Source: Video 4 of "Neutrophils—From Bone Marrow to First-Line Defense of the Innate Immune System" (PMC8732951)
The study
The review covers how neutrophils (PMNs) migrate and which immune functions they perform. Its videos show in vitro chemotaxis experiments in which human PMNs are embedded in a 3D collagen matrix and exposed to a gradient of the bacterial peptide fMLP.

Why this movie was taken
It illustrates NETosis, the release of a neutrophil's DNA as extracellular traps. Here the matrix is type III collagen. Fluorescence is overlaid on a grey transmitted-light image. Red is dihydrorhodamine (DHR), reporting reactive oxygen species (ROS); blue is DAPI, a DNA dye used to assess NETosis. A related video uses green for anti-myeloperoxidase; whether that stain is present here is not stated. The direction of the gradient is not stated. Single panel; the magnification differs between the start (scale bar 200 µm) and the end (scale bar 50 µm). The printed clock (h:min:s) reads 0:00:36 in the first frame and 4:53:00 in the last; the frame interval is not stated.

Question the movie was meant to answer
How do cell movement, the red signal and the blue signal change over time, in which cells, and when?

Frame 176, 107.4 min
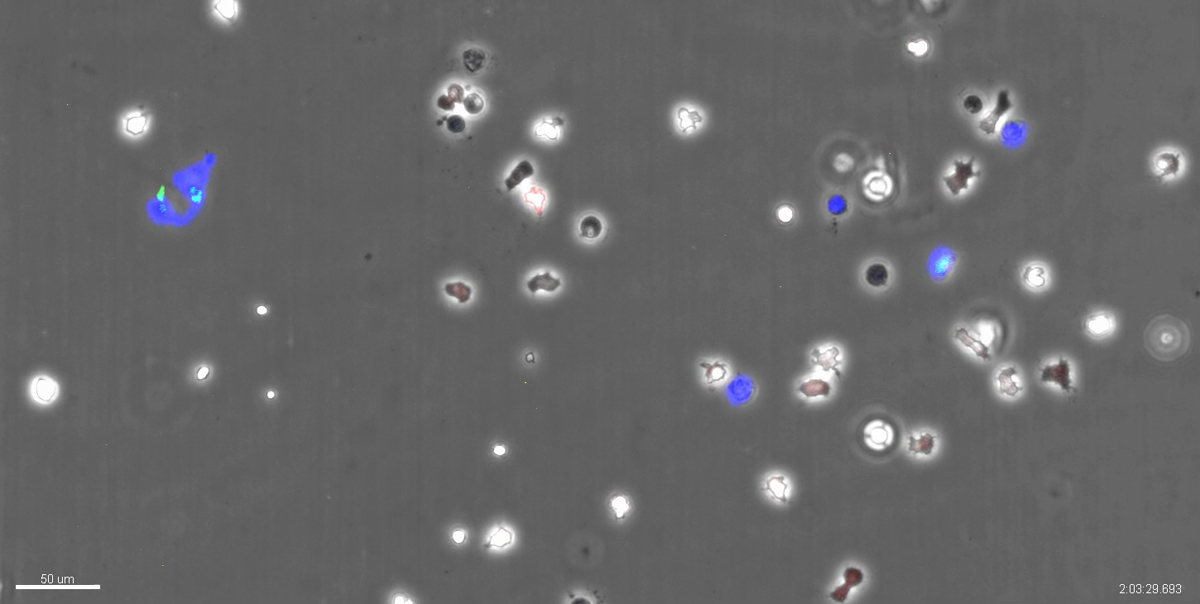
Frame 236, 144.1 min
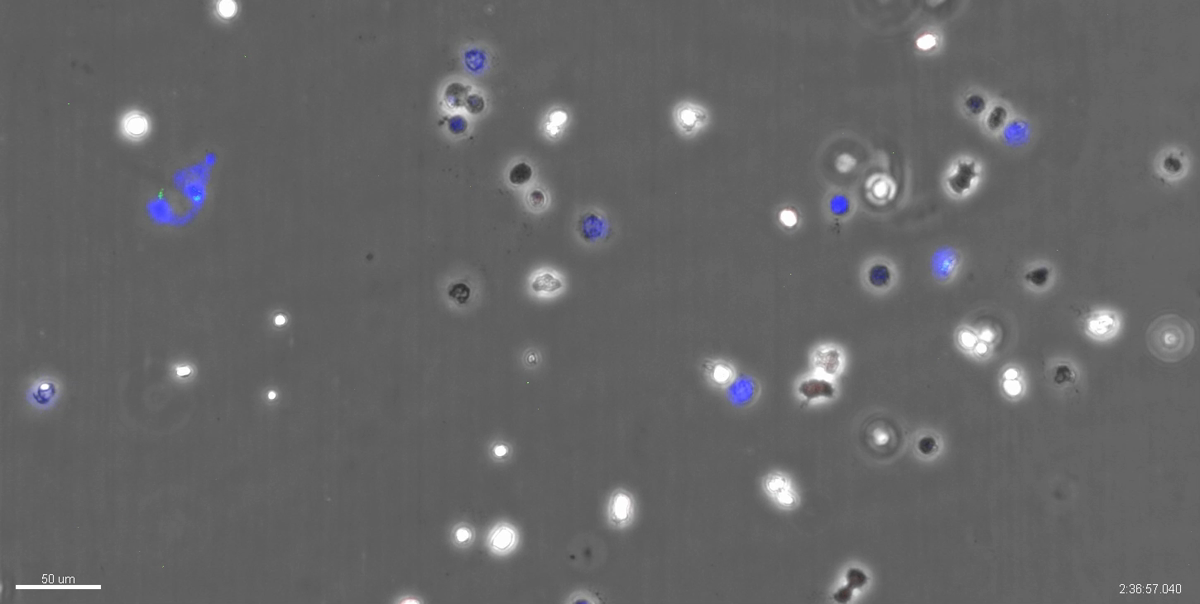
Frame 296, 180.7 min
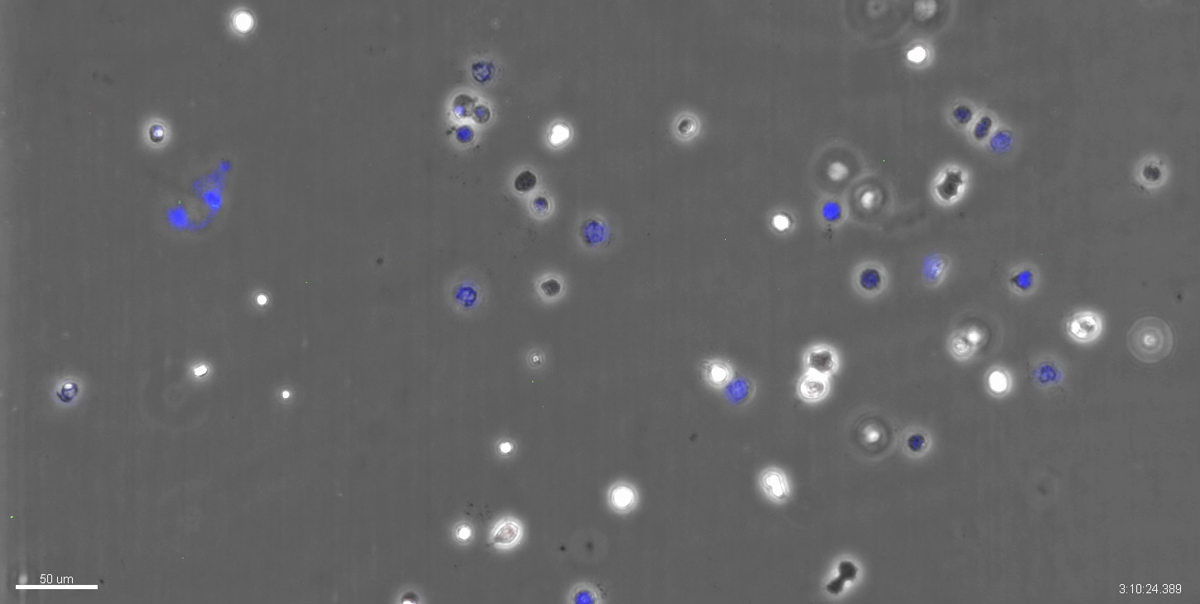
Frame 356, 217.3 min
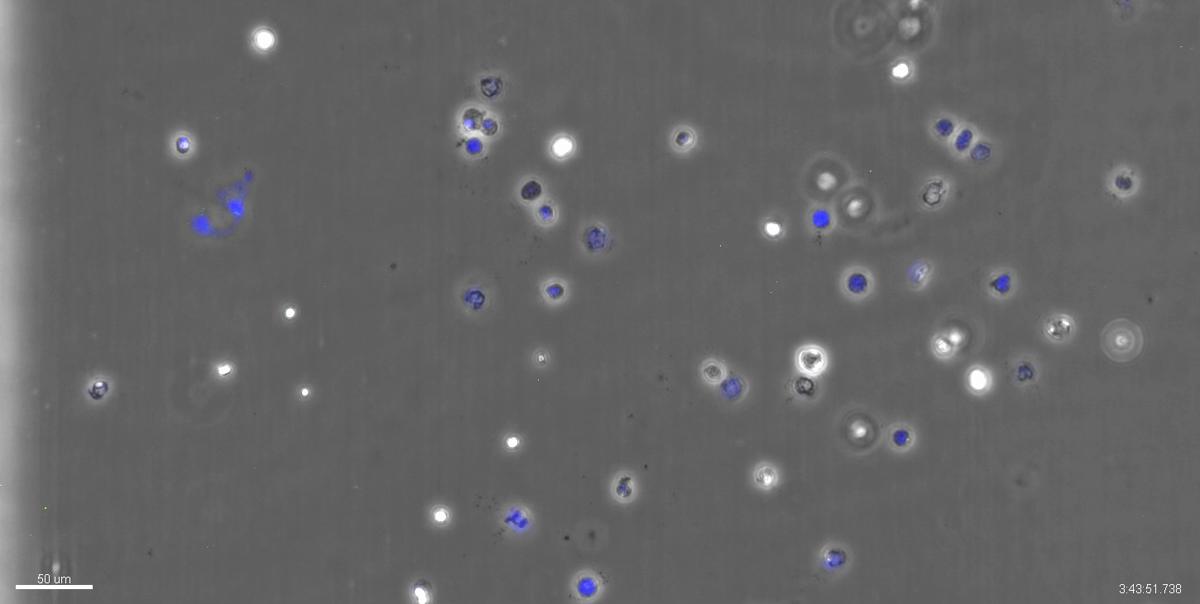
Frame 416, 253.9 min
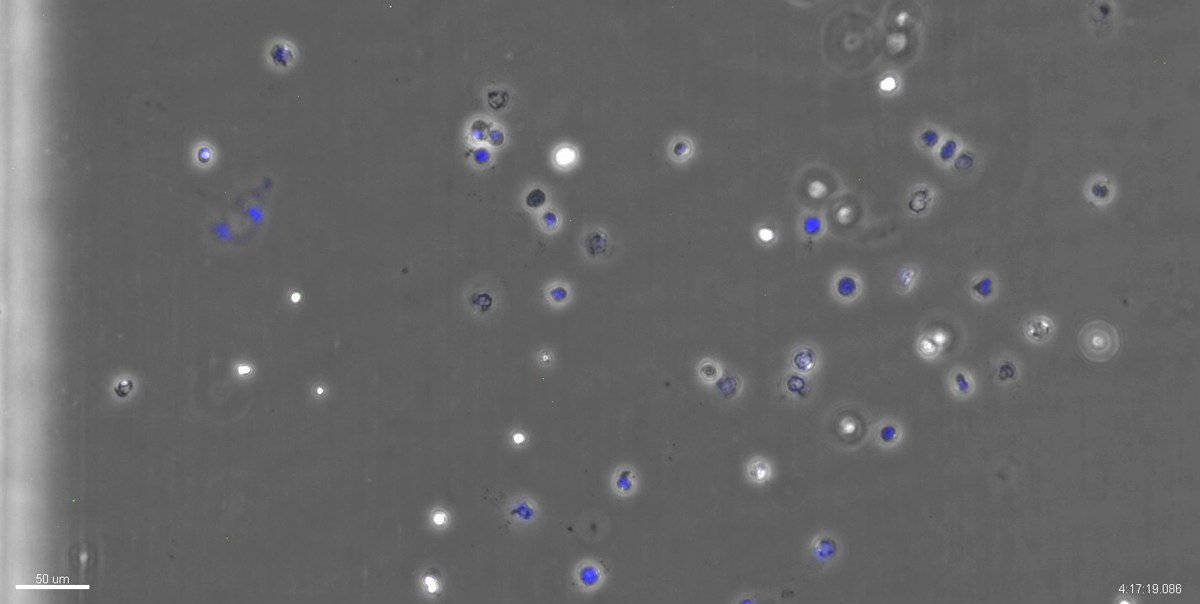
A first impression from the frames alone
DNA signal is lost selectively from rapidly filled nuclei but kept for hours by compact ones. In one field under one illumination, several rapidly filled cells and the U-shaped object fade strongly by 4:53, while the compact nucleus that began staining at 1:02 stays bright almost four hours. Bleaching alone should not choose by nuclear form, although dye binding and thickness differ. Loosened chromatin may be digested or disperse below detection. A NET-like outcome could then appear as vanishing DNA rather than a visible web.

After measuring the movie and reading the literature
Swollen DNA clouds fade; compact dead nuclei stay
In one field, all 9 neutrophil nuclei that swelled into a wide cloud lost most of their visible DNA stain, while 20 of 21 smaller, compact nuclei kept at least 63% of it; why the stain goes was not tested.

What causes the loss could not be tested in this file: there is no fresh dye, nuclease control or unlit area, and no second adequate movie. The selective loss itself is clear.

Neutrophils here crawl, stop, round up and take up the DNA dye. In eight cells the stain appeared within 9-12 minutes as a broad, soft-edged cloud; a ninth broad nucleus was stained from the start. In most others it built over 20-85 minutes in a body of at most 181 square micrometres. All 9 broad nuclei, 217-300 square micrometres, fell to 0-0.30 of peak; 20 of 21 compact ones ended at 0.63 or more. The exception, a small triangular nucleus, fell to 0.36. The clouds dim in place, leaving a granular ghost in phase contrast.

Common timing does not remove the split. Between 216 and 290 minutes all 8 measurable broad nuclei ended at 0.03-0.50 and all 17 compact ones at 0.63 or above. In an adjacent trio the swollen nucleus ended at 0.02 of peak, its neighbours at 0.72 and 0.75. The U-shaped object lost about nine tenths of its displayed signal, with early clipping.

Several results weaken the case. The size cut was drawn after seeing the data, and area is partly tied to brightness. Four compact nuclei were still filling, including three of the four dim ones used for brightness matching. At a fixed 80 minutes after filling, two broad nuclei (0.62, 0.63) nearly meet the lowest kept compact one (0.65). Eight compact nuclei had less than 80 minutes of follow-up. Four compact cells also filled fast, so speed, the first reader's criterion, is not sufficient. Clouds in Videos 5 and 7 showed no net loss over 35-75 minutes, under other display settings.

The likeliest but unproven cause is digestion of opened chromatin. The group's protocol uses 10% fetal calf serum, and NETs in 5% human serum fall to 26.3% in 1.5 hours, while denser meshes last longer. The title of an unopened paper reports NET-degrading nucleases in fetal calf serum. Form-dependent bleaching and spreading below the zero-clipped background survive, and true losses are smaller than displayed. A field-wide change around 160-210 minutes makes rates unreliable.

The passages read in the review do not mention the loss, and Figure 7 stops at 105 minutes. Video 3 appears to be the same field without DAPI. What remains new is a side-by-side example of two fates of single dying nuclei in one gel, and a caution that late counts of blue cells may miss expanded ones.

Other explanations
1. Photobleaching or photodamage that is faster in open chromatin (about 25%). For: fades look roughly exponential; 385 nm light was given repeatedly; no unlit control. Against: 5 uM free DAPI could exchange; nuclei under the same lamp differ fully. Uniform bleaching is rejected; form-dependent bleaching is not.

2. Spreading of intact DNA below the display floor (about 15%). For: the zero-clipped background makes the annulus test (no halo) uninformative. Against: by eye clouds do not enlarge as they dim.

3. DAPI displaced or quenched without DNA loss (about 5%). Not tested.

4. Display threshold, focus, zoom or saturation as sole cause (below 5%). Adjacent nuclei diverge, and nuclei of similar brightness behave differently, though only two non-filling compact nuclei supply that brightness match. A field-wide change around 160-210 min distorts curve shapes.

5. Compact nuclei only look stable because they are still loading dye. True for 4 of 17 in the window (ratio >1.2); the other 13 ended at 0.63-1.14. Slow loading could still hide some loss in these.

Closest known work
PMC9959986 (opened), nearest: NETs fall to 26.3% residual in 1.5 h with 5% human serum, while denser DNA-histone meshes are minimally degraded at 2 h. Same: accessible chromatin goes first, similar timescale. What is left as new: two fates of single dying neutrophils side by side in one serum-containing 3D collagen recording, without added nuclease, and the cause is unproven here.

PMC2792215, "Fetal calf serum contains heat-stable nucleases that degrade neutrophil extracellular traps" (Blood 2009): not in the open collection; title seen in the reference list of PMC5423591.

PMC8589351 (passages read): same assay, onset timing only.

PMC5529471 (passages read): live imaging of NET release against other death; no selective loss in those passages.

PMC5423591 (passages read): live NETosis imaging; no such loss in those passages.

PMC10002918 (not opened; search listing): review of NET degradation.

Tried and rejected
Uniform bleaching: rejected by the same-window comparison. Display floor as sole cause: unlikely, but the dim matched set rests on few plateaued compact nuclei. Local illumination or focus: rejected by the adjacent trio. Halo around faders: nothing found, uninformative because the background is clipped. Fill speed as the deciding factor: weakened by four fast-filling compact cells. Green in Video 3 as a second test of material loss: the early-dead cell's green area varies and falls late (220 to 40 pixels in a 551-pixel region), but it is thresholded and noisy, so not used.

